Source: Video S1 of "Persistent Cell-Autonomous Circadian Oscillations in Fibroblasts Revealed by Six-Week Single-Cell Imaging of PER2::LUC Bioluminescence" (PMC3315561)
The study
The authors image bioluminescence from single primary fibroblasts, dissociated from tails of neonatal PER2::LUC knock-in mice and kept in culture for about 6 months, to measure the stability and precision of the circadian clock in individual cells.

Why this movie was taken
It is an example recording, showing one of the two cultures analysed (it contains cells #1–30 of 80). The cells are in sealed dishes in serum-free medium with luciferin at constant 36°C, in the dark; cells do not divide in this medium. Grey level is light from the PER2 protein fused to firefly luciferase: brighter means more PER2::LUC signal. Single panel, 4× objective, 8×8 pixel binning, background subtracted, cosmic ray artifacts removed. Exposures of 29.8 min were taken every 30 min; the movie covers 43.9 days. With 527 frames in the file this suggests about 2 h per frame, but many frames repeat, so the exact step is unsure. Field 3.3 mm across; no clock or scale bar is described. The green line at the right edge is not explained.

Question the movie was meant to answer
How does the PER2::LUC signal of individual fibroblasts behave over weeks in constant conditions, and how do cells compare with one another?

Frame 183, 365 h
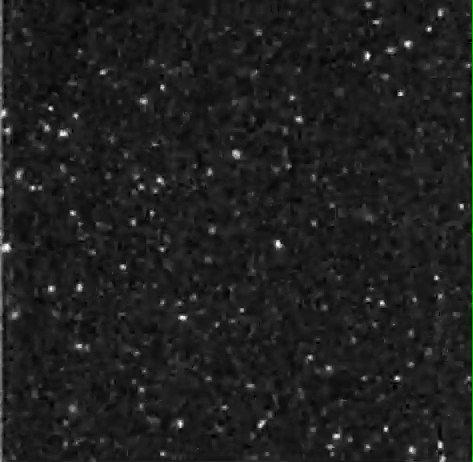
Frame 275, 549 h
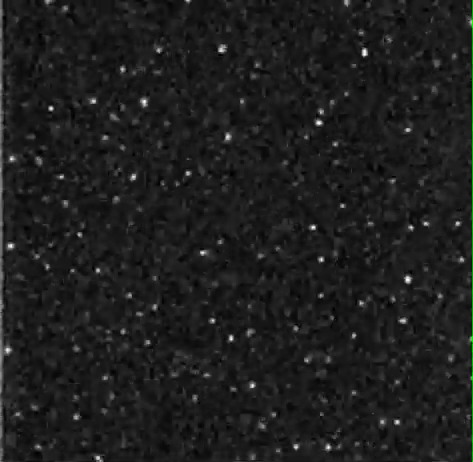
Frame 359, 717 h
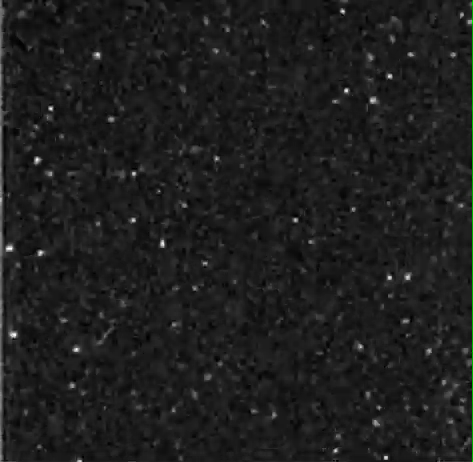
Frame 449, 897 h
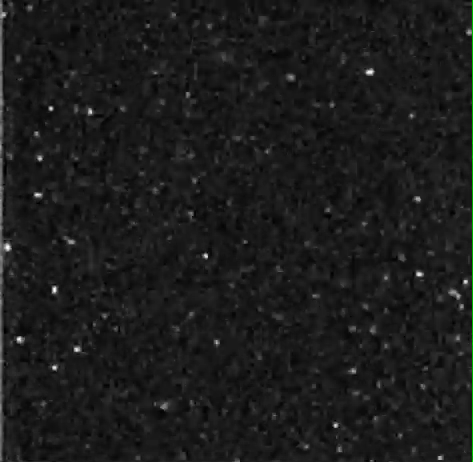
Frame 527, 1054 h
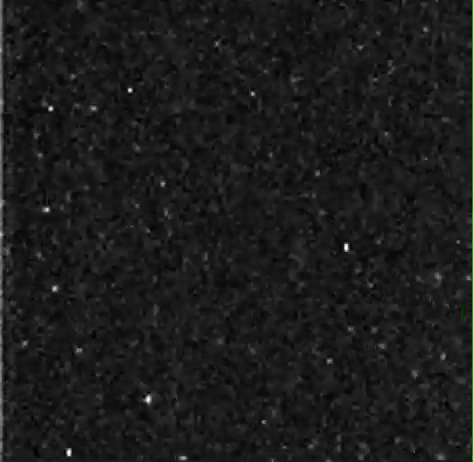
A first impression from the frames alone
The brightest long-lived fibroblast slows from about 24.6 h to nearly 26 h per cycle. Seen: on the roughly 30 h contact-sheet grid, what looks like one source is bright at 210 h, then in groups at 331/361, 481/511, 631/661, 781/811/841 and 961/992/1022 h. Inference: this is a stroboscopic beat between the cell's period and the 30 h sampling. The group centres are about 135, 150, 150, 165 and 180 h apart, which gives periods of roughly 24.6, 25.1, 25.1, 25.5 and 25.8 h. The notes report a similar late lengthening for the edge cell and for the median of all cells. A second strong cell lengthening progressively, without loss of amplitude, argues that surviving cells slow down rather than that slow cells outlive fast ones. Ageing serum-free medium, metabolic decline or changing PER2 turnover could do this; the cause is a guess.

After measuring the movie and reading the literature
The brightest skin cell's clock slows slightly late
The brightest mouse skin cell in this six-week film keeps a daily rhythm that quickens slightly to about 24.9 hours in mid-recording and then slows to about 26 hours, a time course the authors already plot for this very cell, along with a slight slowing of the average cell.

The source is one real cell. Followed through its slow drift, it beats about 41 times without interruption. The reader's 30-hour strobe is genuine, but sparse sampling distorted the early part. Measured frame by frame, the cell does not slow steadily from 24.6 h. It starts near 25.5-25.8 h, shortens to about 24.8-25.0 h in mid-recording, then lengthens to about 26 h from day 32 on. Peak times, midpoint crossings and sine fits agree.

Several tests speak against a special event in this cell. A constant-period clock with its cycle scatter gives an equal spread of window means in 17% of simulations. The whole-record slope is not significant (p=0.27), and a change-point scan gives p=0.054. Only the late-versus-mid contrast is clear (p=0.003), and those windows were chosen after looking.

Other cells in the dish support a shared late lengthening, not a shared U. Of 29 tracked cells, 23 have longer peak intervals on days 28-37 than on days 12-26, but only 14 also start long. Sine fits give 24 of 29, and constant-period surrogates show no bias. The same cells are followed throughout, so loss of fast cells is not the explanation. Late phases are scattered, which argues against shared background light. The tracks are automatic and some may be imperfect.

The paper already contains both parts. The source is cell #25 of Fig. 1B: 39 peaks read from the figure match at a constant 1.41-day offset, with peak heights correlated at r=0.88; no other of 56 tracks matches comparably. It is the only cell near 12 photons/min in Fig. 5. The published wavelet ridge shows the same U ending near 26-26.5 h. The text reports an average upward trend of 0.02 h/day across 80 cells; my 29 cells give 0.022 over the same days. Agreement with the published day axis also argues against uneven frame spacing.

What remains is modest. In this dish the average trend bends upward at about day 19 (CI 10-27, p=0.003 against a line). Beyond day 37, where Fig. 4 stops, only 17 of 29 cells lengthen further, so continuation is not established. Luciferin decline can delay the reported phase by about two hours, too little for ten or more longer cycles (inference). Ageing medium and altered PER2 turnover are untested. Dataset S1, unavailable here, would settle whether the bend recurs in the second culture.

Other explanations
1. Pure stochastic wander of a constant-period clock. For: this spread occurs in 17% of simulations, whole-record slope p=0.27, change-point p=0.054. Against: 23-24/29 cells lengthen late and constant-period surrogates stay at 24.9-25.0 h in every window. About 20% for this cell, under 5% for the cohort.

2. Time-base artefact (frame spacing changes late). For: the file holds about a quarter of the original images. Against: peak times follow the paper's own day axis, residual slope 0.006 h/day, within by-eye reading. The raw timestamps could not be checked. About 3%.

3. Different cells strung together. Against: continuous track; cycle-by-cycle match to Fig. 1B that no other track gives. About 1%.

4. Survivor bias. Against: the same cells are followed through every window. Selection does require rhythmicity throughout, so cells that died were not tested. About 3% as sole cause.

5. Luciferin loss delaying the reported phase. For: PMC5117186 finds about 2 h later PER2::LUC phase at lower luciferin. Against (inference): about 1 h per cycle for more than 10 cycles needs roughly 10 h of accumulated delay. Under 5%; not tested directly.

6. Background oscillation leaking in. For: the late whole-field mean fits about 25.6 h, weakly (R² 0.29). Against: local background subtraction gives the same trend and late phases are not aligned (R=0.20, n=29). About 3%.

7. Filter edge effects late. Against: surrogates show none, though real noise may differ.

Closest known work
Nearest: PMC3315561 (opened; source paper) - same cell plotted, same average trend; differs only in describing it as stability. Left as new: at most the shape of the average trend in this one dish. PMC5117186 (passages opened): luciferin alters PER2::LUC phase and amplitude in fibroblasts and lengthens period at high concentration (2.5 mM and above in fibroblasts); no six-week drift in the passages read. PMC7289596 (passages opened): period differences among clonal fibroblasts are stable over 20 passages; between clones, not drift within a cell. PMC7425987 (passages opened): clonal period heterogeneity has stochastic and heritable parts; same difference. PMC2776301 (passages opened): noisy-oscillator models of single fibroblasts, an earlier dataset; passages read do not address drift. PMC4596014 (search result only): period lengthening with animal age, a different system.

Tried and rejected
First greedy fixed-aperture track gave a false amplitude dip at 280-350 h from mis-centring; replaced by centroid refinement. The automatic single-pixel track of this cell gave 25.95/25.45 h mid-recording with R² down to 0.47, against the refined track, and was replaced; this warns that other automatic tracks may also be imperfect. Tracking the left-edge cell failed (intervals 18-37 h, R² down to 0.04), so the reader's remark about it is unchecked. Earlier wording that lengthening plainly continues past day 37 was narrowed after the per-cell count (17/29), and the earlier 'flat until day 28' was replaced by a fitted bend at day 19. Tested and rejected: frame duplication, background leakage, phase alignment, fit and edge bias. Could not be run: raw timestamps, Dataset S1, second culture.

